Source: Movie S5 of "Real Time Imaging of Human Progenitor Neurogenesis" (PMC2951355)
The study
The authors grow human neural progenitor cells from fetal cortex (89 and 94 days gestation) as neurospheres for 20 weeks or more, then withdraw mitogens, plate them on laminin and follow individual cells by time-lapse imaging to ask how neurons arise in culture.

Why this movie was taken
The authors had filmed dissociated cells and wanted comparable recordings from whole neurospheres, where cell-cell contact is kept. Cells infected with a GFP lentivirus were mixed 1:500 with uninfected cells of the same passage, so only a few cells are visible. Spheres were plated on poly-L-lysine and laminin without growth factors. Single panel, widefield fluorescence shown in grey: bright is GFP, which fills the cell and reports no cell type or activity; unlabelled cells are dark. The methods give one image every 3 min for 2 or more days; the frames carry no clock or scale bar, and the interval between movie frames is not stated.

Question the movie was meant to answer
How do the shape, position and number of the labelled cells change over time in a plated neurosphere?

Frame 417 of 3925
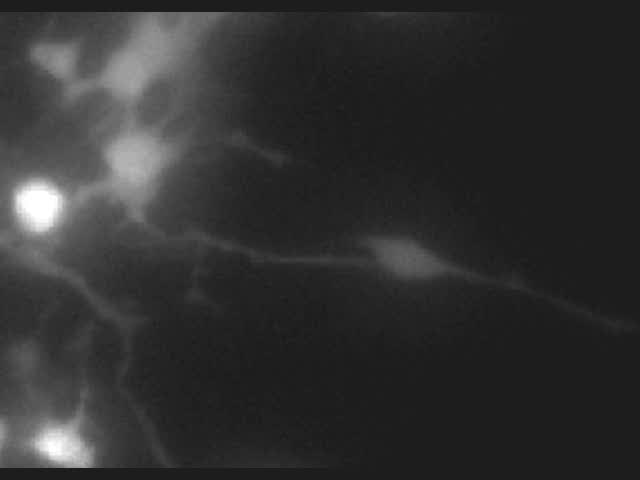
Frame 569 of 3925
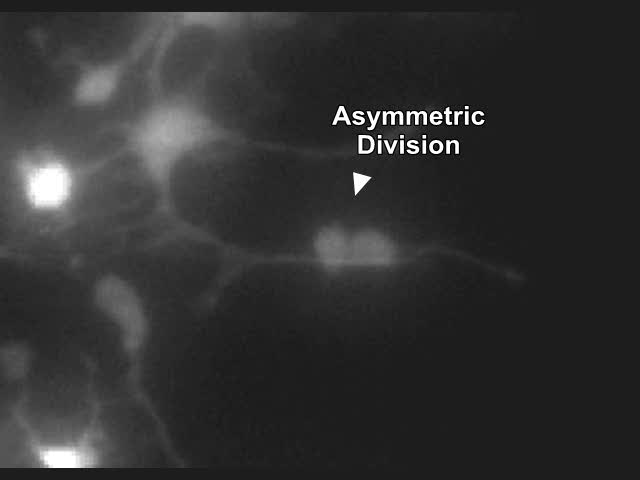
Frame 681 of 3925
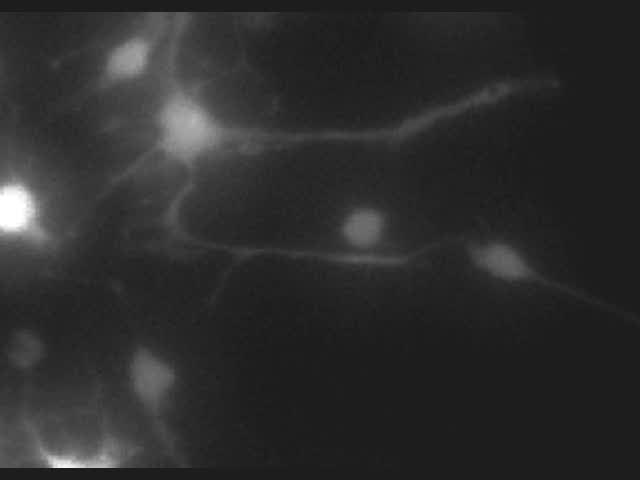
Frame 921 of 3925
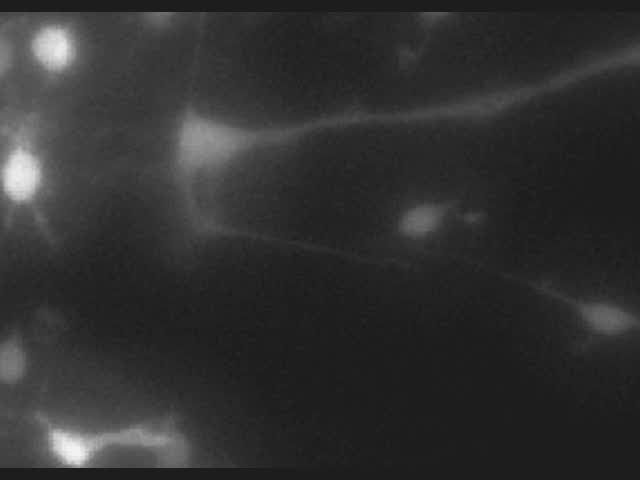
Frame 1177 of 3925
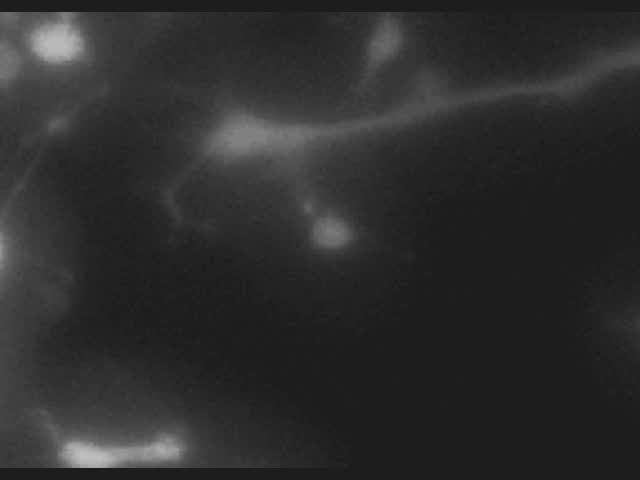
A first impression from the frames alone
A labelled neighbour's process reaches the mother cell before both divisions of the lineage. Seen: a neighbour's process extends along the rear fibre and forms a continuous outline with the radial glial cell (337-449) before that cell rounds and divides (marked at 561). Nearly 3000 frames later, a different, dim process advances to the inner daughter (3137-3473), passes it (3585-3697), and the cell then rounds and divides (3697-3809). The summary raises contact only for the second division, but the order is the same in both. Only about 1 in 500 cells is labelled at mixing, so two labelled contacts may be notable. Clonal clustering or many unlabelled contacts could make this trivial. Established: contact-dependent signals such as Notch and adhesion act on neural progenitors. Inference: arrival of a process could permit or time mitosis. Two events in one lineage cannot establish this.

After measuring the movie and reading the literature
Neighbours touched a dividing cell, probably by chance
A labelled neighbour's fibre appears to touch the dividing cell before both divisions of one lineage, but of six such contacts picked out by eye only three were followed by a division, after 3 to 19 hours, and two of six scorable divisions had no visible labelled contact, so a trigger is not shown.

What cannot be tested comes first. Whether contact times mitosis needs many lineages scored against shuffled tracks, all cells labelled, a cell-cycle reporter and cut processes. These movies offer none. Only the order of events can be judged.

That order is seen in 2 of 2 divisions of this lineage. The radial glial cell's outline with its labelled neighbour is broken at frames 309-344, continuous by about 365, and the cell rounds at about 500. Later a dim fibre closes a gap of about 150 pixels and meets the multipolar daughter at about 3396-3445; the daughter cleaves by 3816. With the Fig. 6 clock the lags are roughly 2.6 h and 7 h. Widefield cannot separate touch from overlap.

The interpretation is not supported. The earlier event is a re-contact: the mother's rear fibre joined the same cluster until about 281, and the line may partly be her own fibre, since asymmetric divisions here keep a thinned process. Of six contact episodes picked by eye in S5 and S6, three were followed by division, at about 2.6, 7 and 19 h, and three were not. Of six scorable divisions in S1, S3, S4, S5 and S6, four had prior contact and two did not. The daughter's soma was growing before the second fibre arrived, with no extra step after.

Several results go against my reading or weaken it. Four of six is compatible with a weak effect. Two of the three unanswered contacts were on newborn daughters that could not soon divide, and two of those three cells left view. S3 and S4 are tight crops, and unlabelled neighbours are invisible everywhere. The steepest rise in soma area coincides with elongation as the fibre approached. The strict continuity measure failed on noise. One frame, 3361, suggests an earlier brief touch. I therefore put coincidence at about 75%, not higher.

The source paper shows the second fibre in Fig. 6D-F without comment, and its authors overlaid 'Cell-cell contact' shortly before 'Division' in Movie S1, without a causal claim in the passages I read. The nearest opened result is the fly notum, where progenitor protrusions time neighbours' mitoses by inhibition. What remains new is only an unremarked order of events in one lineage.

Seen: two apparent contacts, each followed by division. Inferred: common, long-lived contacts would often give this order. Untested: any cause.

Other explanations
1. Contact permits or times mitosis: about 5%. For: 4 of 6 scorable divisions and 2 of 2 in this lineage had prior contact. Against: lags of about 2.6, 7 and 19 h, 3 of 6 contacts not followed, 2 of 6 divisions without visible contact. No perturbation.

2. Shared or reverse cause (an enlarging, elongating pre-mitotic cell is more readily met): about 10%. For: area and eccentricity rise before the second contact, and the soma moves left toward the fibre (x about 450 to 370). Against: the fibre tip also advances by itself on a nearly straight path.

3. No true contact, only overlap in projection (either event): about 10%. Widefield cannot resolve depth; the cell shifts off the second fibre before cleaving.

4. A compatible contributor to the first event, not exclusive of the above: the line is partly the mother's own thinned rear fibre, about 35%. For: the paper describes retained, GFP-evacuated processes, and continuity at 281. Against: a tip with side branches advances from the neighbour's base at 316-358.

5. Splice or display artefact: under 1%. The largest frame jumps (8, 729, 967) lie outside the contact windows; moderate ones at 3494, 3501 and 3578 lie in the second, and viewed frames are continuous there.

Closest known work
Nearest opened: PMC8933001 (passages read). Fly sensory organ progenitors' protrusions and Scabrous/Delta-Notch set the timing of neighbours' mitosis. Same: processes from nearby cells bear on when a progenitor divides. Differs: inhibitory, perturbed genetically, fly epithelium.

PMC11789279 (opened; abstract and introduction passages): mouse spinal progenitor protrusions up to about 20 um, co-localising with DLL1. Differs: Notch patterning; no division timing in the passages returned.

PMC2951355 (source, opened): the contacts are visible in Fig. 6 and contact is labelled before division in S1; no causal claim in the passages read.

PMC6584357 (abstract only, not opened): zebrafish neurons' Delta-bearing protrusions pattern differentiation. PMC7345741 (abstract only, not opened): review of Delta-Notch influence on progenitors.

Left as new: only an unremarked order of events in 2 of 2 divisions of one lineage; no demonstrated mechanism.

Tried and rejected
Path-minimum ridge contrast: failed its positive control (negative where a fibre is visible), so replaced by the 20th percentile against one displaced path; that choice was made after seeing the noise. Automatic fibre segmentation breaks near the halo and merges with the cell's own processes, so contact after 3400 rests on viewed frames plus the trend. A contact-versus-division permutation test was not run: two divisions give no power, and contact episodes were picked by eye rather than scored in every frame. S2 could not be scored (crowded phase contrast). The S6 lag assumes the S5 frame rate and the focus changes just before 2101, so contact may have begun earlier.

